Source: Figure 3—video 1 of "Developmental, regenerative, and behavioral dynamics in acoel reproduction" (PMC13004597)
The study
The authors describe the reproductive anatomy, growth, regeneration and egg laying of the acoel worm Hofstenia miamia, a hermaphrodite, using live imaging, histology and fluorescent staining. The male copulatory apparatus lies at the anterior, near the ventral surface. Its penis sheath is a long, conical structure that connects at its anterior end to the male gonopore, a small opening just behind the mouth; a bundle of needle-like stylets sits just behind the sheath's base.

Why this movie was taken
It is part of the fine description of the male organs. A live worm is viewed from its ventral surface. The movie is a single greyscale panel that looks like transmitted light; no marker is mentioned. The worm's outer epidermis is ciliated. The sheath is in view, but nothing is labelled, and orientation, frame interval, playback speed and scale are not given. Of 183 frames about 61 are distinct, so many are repeats. The view can shift between frames, and the lower part of the last frame is black, without image data.

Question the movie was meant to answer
Is there any active movement at the lining of the penis sheath in the living worm, and if so, where and of what kind?

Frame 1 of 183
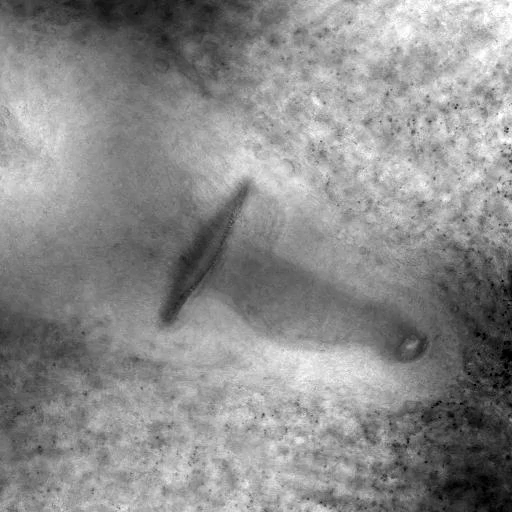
The system is the male copulatory apparatus of a live *Hofstenia*, a hermaphroditic acoel, seen through its ventral body wall. The penis sheath is a long cone that opens anteriorly at the male gonopore, just behind the mouth, with needle-like stylets behind its base. During mating it presumably guides the stylets and sperm outward. The film asks whether the sheath's lining moves on its own: beating cilia could move fluid, mucus or sperm through the lumen, whereas contraction of surrounding muscle would bend or narrow the whole wall.

The sheath is most likely the smooth, tapering body in the middle of the field, set in clear tissue and flanked by granular, speckled body wall. Its narrow end finishes in a small ring with a light-transmitting centre, and a dense spindle lies across its broad end. Two readings are open. A cone whose base lies near the stylets suggests that the narrow end leads to the gonopore, with the ring as the opening and the spindle near the stylet end. The spindle's crosswise position instead suggests a slit-like opening such as the mouth, with the sheath running backward from it. One frame cannot settle this.

The apparatus appears intact, with no stylets protruding from the ring. Fine texture along the spindle's edge could be cilia, but only successive frames can show beating, and the ciliated epidermis overlying the organ must be excluded as its source.

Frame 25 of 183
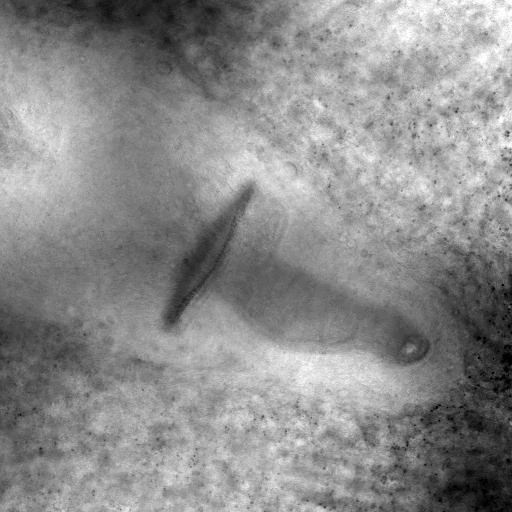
The lining of the penis sheath is already in motion along its length, while the organ as a whole stays at rest. The cone keeps its taper, and the dense spindle neither opens nor shifts relative to it; the small displacement is shared with nearby tissue, so the worm or the view is drifting.

Inside that steady outline, fine detail is renewed from one distinct image to the next. Along one long wall, the smooth border breaks into small bumps (frames 16 to 22), then a thin wavy line runs just inside it (frame 25). Beside the spindle, the arc joining its tip to the sheath's shoulder alternates between one curve and several, and the ring's light centre changes shape. The change follows the sheath's outline and stops there: the clear tissue just outside alters much less, although it lies under the same ciliated epidermis. Surface cilia or a focus shift would be expected to affect both.

Such rapid, fine, repeated change without bending of the organ is what cilia beating on an inner epithelium would produce; muscle would move the whole wall. Single strokes are not resolved, probably because they are shorter than the gap between images.

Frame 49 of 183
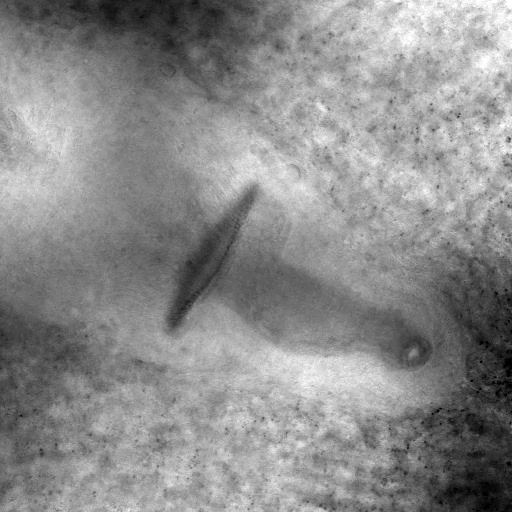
The sheath's lining keeps moving while the surrounding muscle stays quiet. The cone keeps its taper and its spacing from the spindle and ring almost unchanged, no stylets emerge, and the slight displacement is shared with nearby vesicles and body-wall granules.

The movement again follows the inner border. One long wall ripples near the narrow end (frame 37) and has a wavy edge at frame 49. The arc beside the broad end is a full rounded curve at frame 40, then only a short doubled line, while the ring's light centre alternates between compact and elongated without progressively opening. The tissue just outside the sheath, and the far side of the spindle, change far less.

This supports cilia lining the sheath rather than two isolated active spots, and makes epidermal cilia over the organ an unlikely source. The arc behaves like the rest of the border, so it is probably the edge of the ciliated cavity where it flares at the broad end. The images are too widely spaced to follow a stroke, and no transported material is seen.

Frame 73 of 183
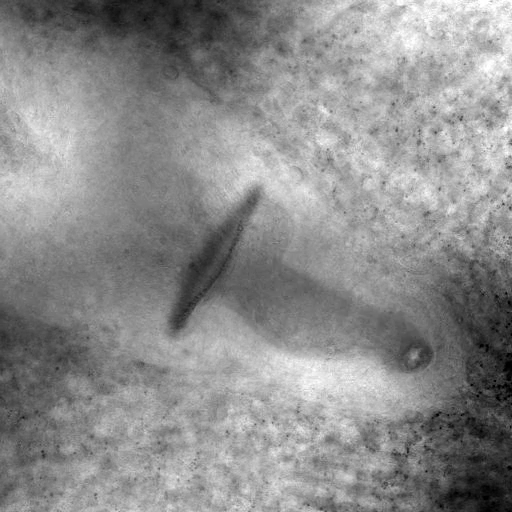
Cilia are probably still beating along much of the sheath's lining, with the organ otherwise at rest: the sheath keeps its taper, the spindle stays closed and the ring keeps roughly the same diameter, so no sustained muscle contraction or opening is evident.

Inside its steady rim, the ring's light centre switches repeatedly between an elongated streak and a compact or broken spot. This is the most active site, and something mobile within it, probably cilia or the mucus they stir, fits better than a sphincter, which should also move the rim. The long wall leading to it also flickers: a fine uneven line lies along its border at frame 67, and the border shifts in detail from image to image. The arc at the broad end returns as a full curve at frame 70 and fades again by 73.

The detail is replaced at each new image rather than drifting gradually, as slow focus change would make it do. That also means the beat is not resolved, so no stroke direction or frequency can be read.

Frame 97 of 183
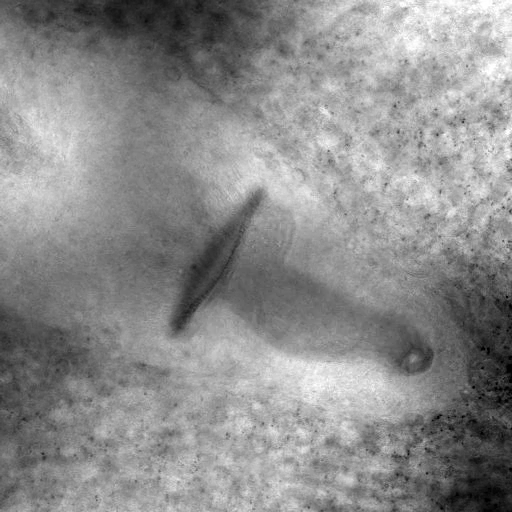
The sheath's lining remains active from the ring to the broad end, without any squeeze of the organ: the sheath keeps its taper, the spindle stays closed and no stylets protrude. The ring and spindle have come about 2% closer since the start, but the surrounding body wall has deformed by a similar amount, so this is the worm's slow shape change rather than the sheath contracting.

The ring's light centre passes between an irregular streak and a compact spot within a nearly constant rim. Along the neighbouring long wall a dark line appears inside the border at frame 76 and a bump at frame 79, when a fine double line also crosses the broad part of the sheath. The arc ends the interval as closely spaced parallel lines. Parallel lines of this kind would fit rows of cilia caught at different stroke phases, although a folded lining could also contribute.

The faint lines over the broad part suggest that the motion is not confined to the outline but also lies on the lining facing the viewer. Cilia remain the likeliest cause; neither strokes nor a travelling wave can be followed reliably.

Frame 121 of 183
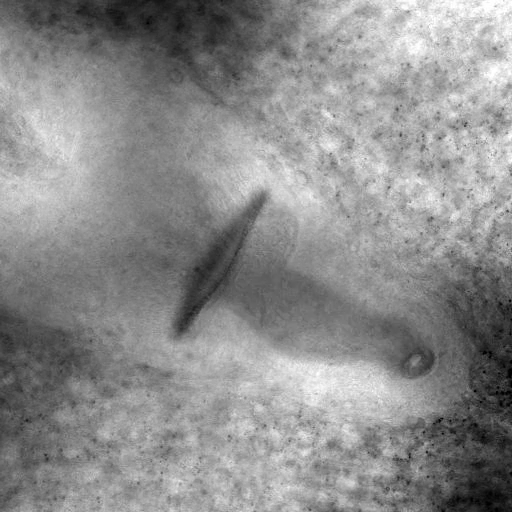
The sheath stays relaxed while its lining keeps flickering along its length. The ring's rim holds its diameter as its light centre goes from compact to streaked, then broken and angular, and finally becomes a slanted oval. The long wall beside it carries short ripples and fine lines at frames 106 to 115, and the arc at the broad end goes from several parallel lines to a fainter curved edge with traces of more than one line.

Back-and-forth change with no widening fits cilia beating in a narrow space better than a contracting sphincter. Because the activity runs continuously from the ring along the sheath wall, the ring is probably an end of the same ciliated cavity. It could be the gonopore, as the cone's taper suggests, or the lumen seen end-on where it turns deeper, which is the reading required if the spindle is the mouth. In the authors' companion film the gonopore itself is an opening with beating cilia, so a ciliated ring is compatible with the first reading without proving it.

No transported material is visible.

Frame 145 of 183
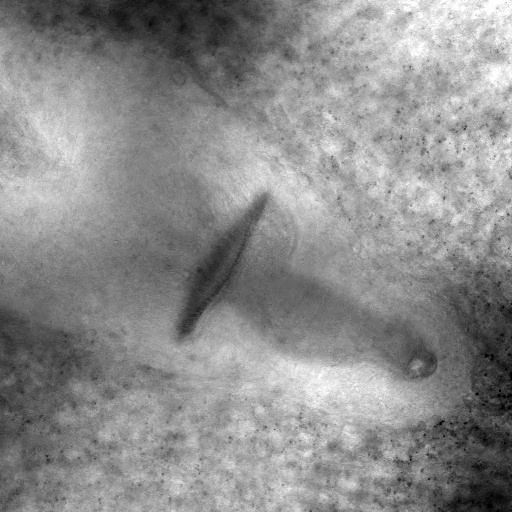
The lining moves at both ends of the sheath and along the wall between them, while the organ itself stays relaxed. The narrow half of one long wall is clearest here: its edge is rippled at frame 127, has a scalloped double contour running toward the ring at frame 130, and is bumpy again at frame 142. Between these images the border smooths out, so this is repeated movement in place rather than a lasting fold.

At the broad end, the arc is doubled at frame 127, fades around 130 to 133, sharpens by 136, weakens, and returns as a doubled curve at 145. The spindle's beaded edge close by stays well defined, and the tissue outside the arc changes little, so a general focus change is unlikely. The ring's light centre turns from an oval into an irregular, lobed patch within its rim.

Cilia sweeping along the curved inner epithelium, caught at different stroke phases, fit all three sites. They could keep fluid or mucus moving through the lumen, but that function is a guess, since no material is seen carried and no stroke is resolved.

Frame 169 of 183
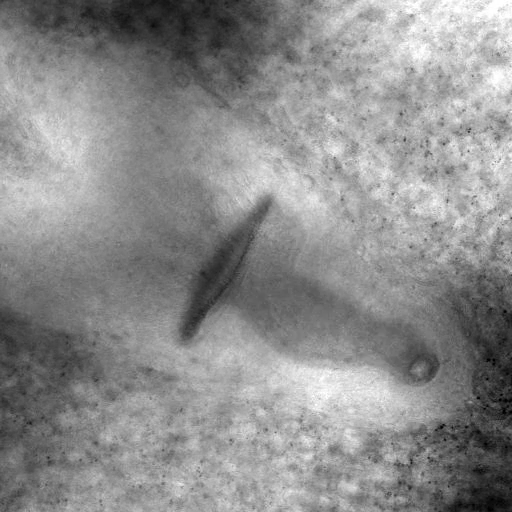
The ciliated lining, as it now seems to be, goes on flickering with no sign of slowing or of muscle joining in. At the broad end, the arc is faint at frame 151, doubled at 157, faint at 160, a clear set of nested curves at 163 and faint again by 169, always in about the same place relative to the spindle. Along the long wall near the ring, fine swirled texture appears inside the border at frame 154 and thin lines follow the border at 163 and 166. The ring's centre changes shape inside an unchanged rim, again without dilation.

These changes occur at the same strength as at the start, so the activity is sustained rather than a brief response. A rigid fold going in and out of focus would change as one piece, whereas here the arc, wall and ring vary independently, as neighbouring patches of cilia out of phase would.

The fine lines that fan from the tissue beside the spindle, on the side away from the sheath, stay still through all this, so they are unlikely to be beating cilia. No stroke direction or transported material can be followed.

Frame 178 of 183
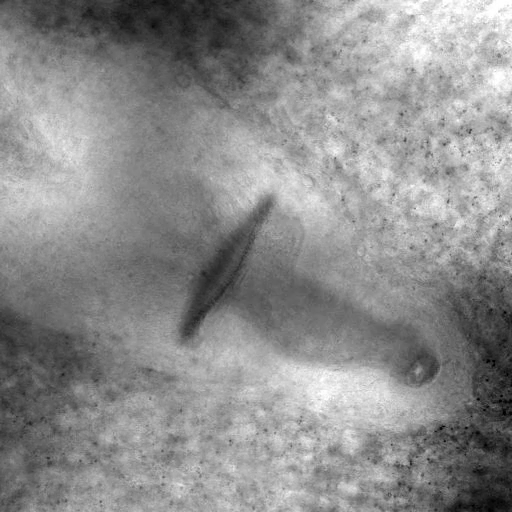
The copulatory apparatus remains relaxed: the spindle stays closed, no stylets emerge, and the lining is still active along the sheath. At the broad end the arc is faint at frames 172 and 175, then returns as a clear curve with inner lines. In the ring, the light centre narrows to a slanted streak, broadens and ends as a small angular spot inside an unchanged rim. The long wall between them shows a fine inner line and a raised, uneven border over the same images.

Since the start, the sheath has shortened by only about 2 to 3% along its axis and turned slightly, and the body wall beside it has deformed by a similar amount. This gradual change is the animal or its mounting shifting; it is much slower than the flicker and cannot be its cause.

Over the whole film so far the arc and ring do not sharpen or fade together, which argues against a shared focus shift and for local movement. Ciliary beating on the lining is the best explanation. Its stroke, frequency and direction remain unresolved.

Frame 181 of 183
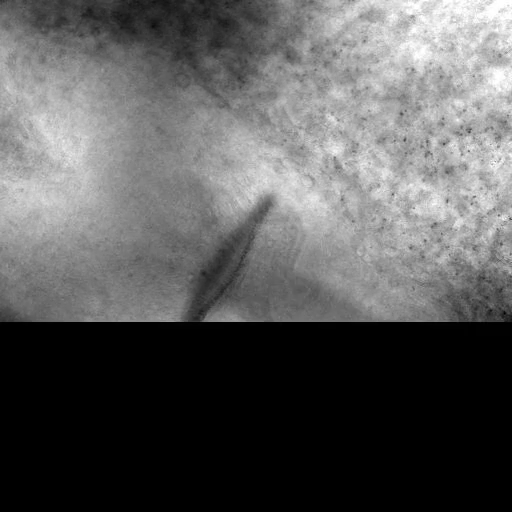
The sheath's broad end is still flickering in the part of the organ that can be assessed; the ring and narrow end lie in the region without image data, so their disappearance says nothing about the worm. The arc beside the broad end has loosened into several faint, closely spaced lines, and a faint line across the broad part of the sheath is visible again. Meanwhile the spindle's beaded edge and a nearby vesicle keep their sharpness and position, and the tissue outside the arc changes about half as much, which favours local movement over refocusing or body-wall contraction.

Taken together, the sheath shows no local contraction or stylet protrusion, only sustained fine movement in place. It extends along the lining from the ring, along the long walls and most plainly one of them, to the arc and the sheath-facing border of the spindle, and it ends at the organ's outline. Cilia beating on the inner epithelium explain this best. They could stir or clear fluid and mucus, or help move sperm, but no material is seen carried, and neither individual strokes nor their direction is resolved.

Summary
The penis sheath of *Hofstenia* is a conical passage to the male gonopore, with stylets behind its base. It presumably guides stylets and sperm outward during mating, and a ciliated lining could move fluid or mucus through it. Here the probable sheath stayed relaxed from frame 1 to 178: it kept its taper, the dense spindle across its broad end stayed closed, and no stylets emerged. It shortened by only about 2 to 3% and turned slightly, in step with a slow drift and similar deformation of the surrounding body wall.

Within that steady outline, the lining flickered throughout. The ring at the narrow end was most active, its light centre changing shape inside a nearly constant rim. One long wall rippled (frames 16 to 22, 37, 79, 130, 142), and at the broad end a thin arc alternated between a clear doubled curve, several lines and near absence (clear at 145, faint at 169, several lines at 181). The activity was as strong at the end as at the start. By 181 the narrow end had no image data.

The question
Yes: there is active movement at the sheath's lining, and it extends along the sheath rather than at isolated points. It is strongest in the ring and along the narrow half of one long wall, clear along the broad-end arc and at the spindle's tips on the sheath-facing side, and weaker over the rest of the sheath, including the other long wall. The difference between the walls may reflect which one is in focus.

The movement is fine, rapid and repeated, with detail replaced at almost every distinct image. It stops at the organ's outline, although tissue on both sides lies under the same epidermis, so epidermal cilia are an unlikely source. It does not follow focus, and the slow drift cannot produce it. Muscle contraction should bend the wall or change the rim, which did not happen. Beating cilia on the lining are therefore the best explanation, and the authors' companion film of the ciliated gonopore shows a similar kind of renewed fine detail. Individual cilia, stroke, beat frequency, true wave direction and transported material are not resolved.

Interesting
1. The moving zone continues from the sheath along the spindle's sheath-facing border to both its tips, while its far side is quiet. The ciliated cavity may therefore flare at its broad end and be bounded by the spindle. I am confident of the pattern but not of whether the spindle is the mouth, another slit-like opening or the stylet bundle. Staining for acetylated tubulin and F-actin, with the stylets imaged in the same worm, would distinguish these.

2. The ring's centre changes without its rim dilating. The cone's taper favours the ring as the gonopore; if the spindle is the mouth, it could instead be the lumen seen end-on. Confidence in local motion is high and in identity low. Through-focus imaging in a worm of known orientation would settle it; beads introduced into the lumen would show any flow.

3. Along the long wall, the ripples keep some likeness over short stretches from one image to the next, displaced along the wall. This could be metachronal coordination, but the displacement differs between the two halves of the wall and the images may be too sparse to give the true direction. Confidence is low. High-speed imaging well above the beat frequency would test it. The fine lines fanning beside the spindle, in contrast, stay still, so they are more likely muscle fibres or folds than beating cilia.

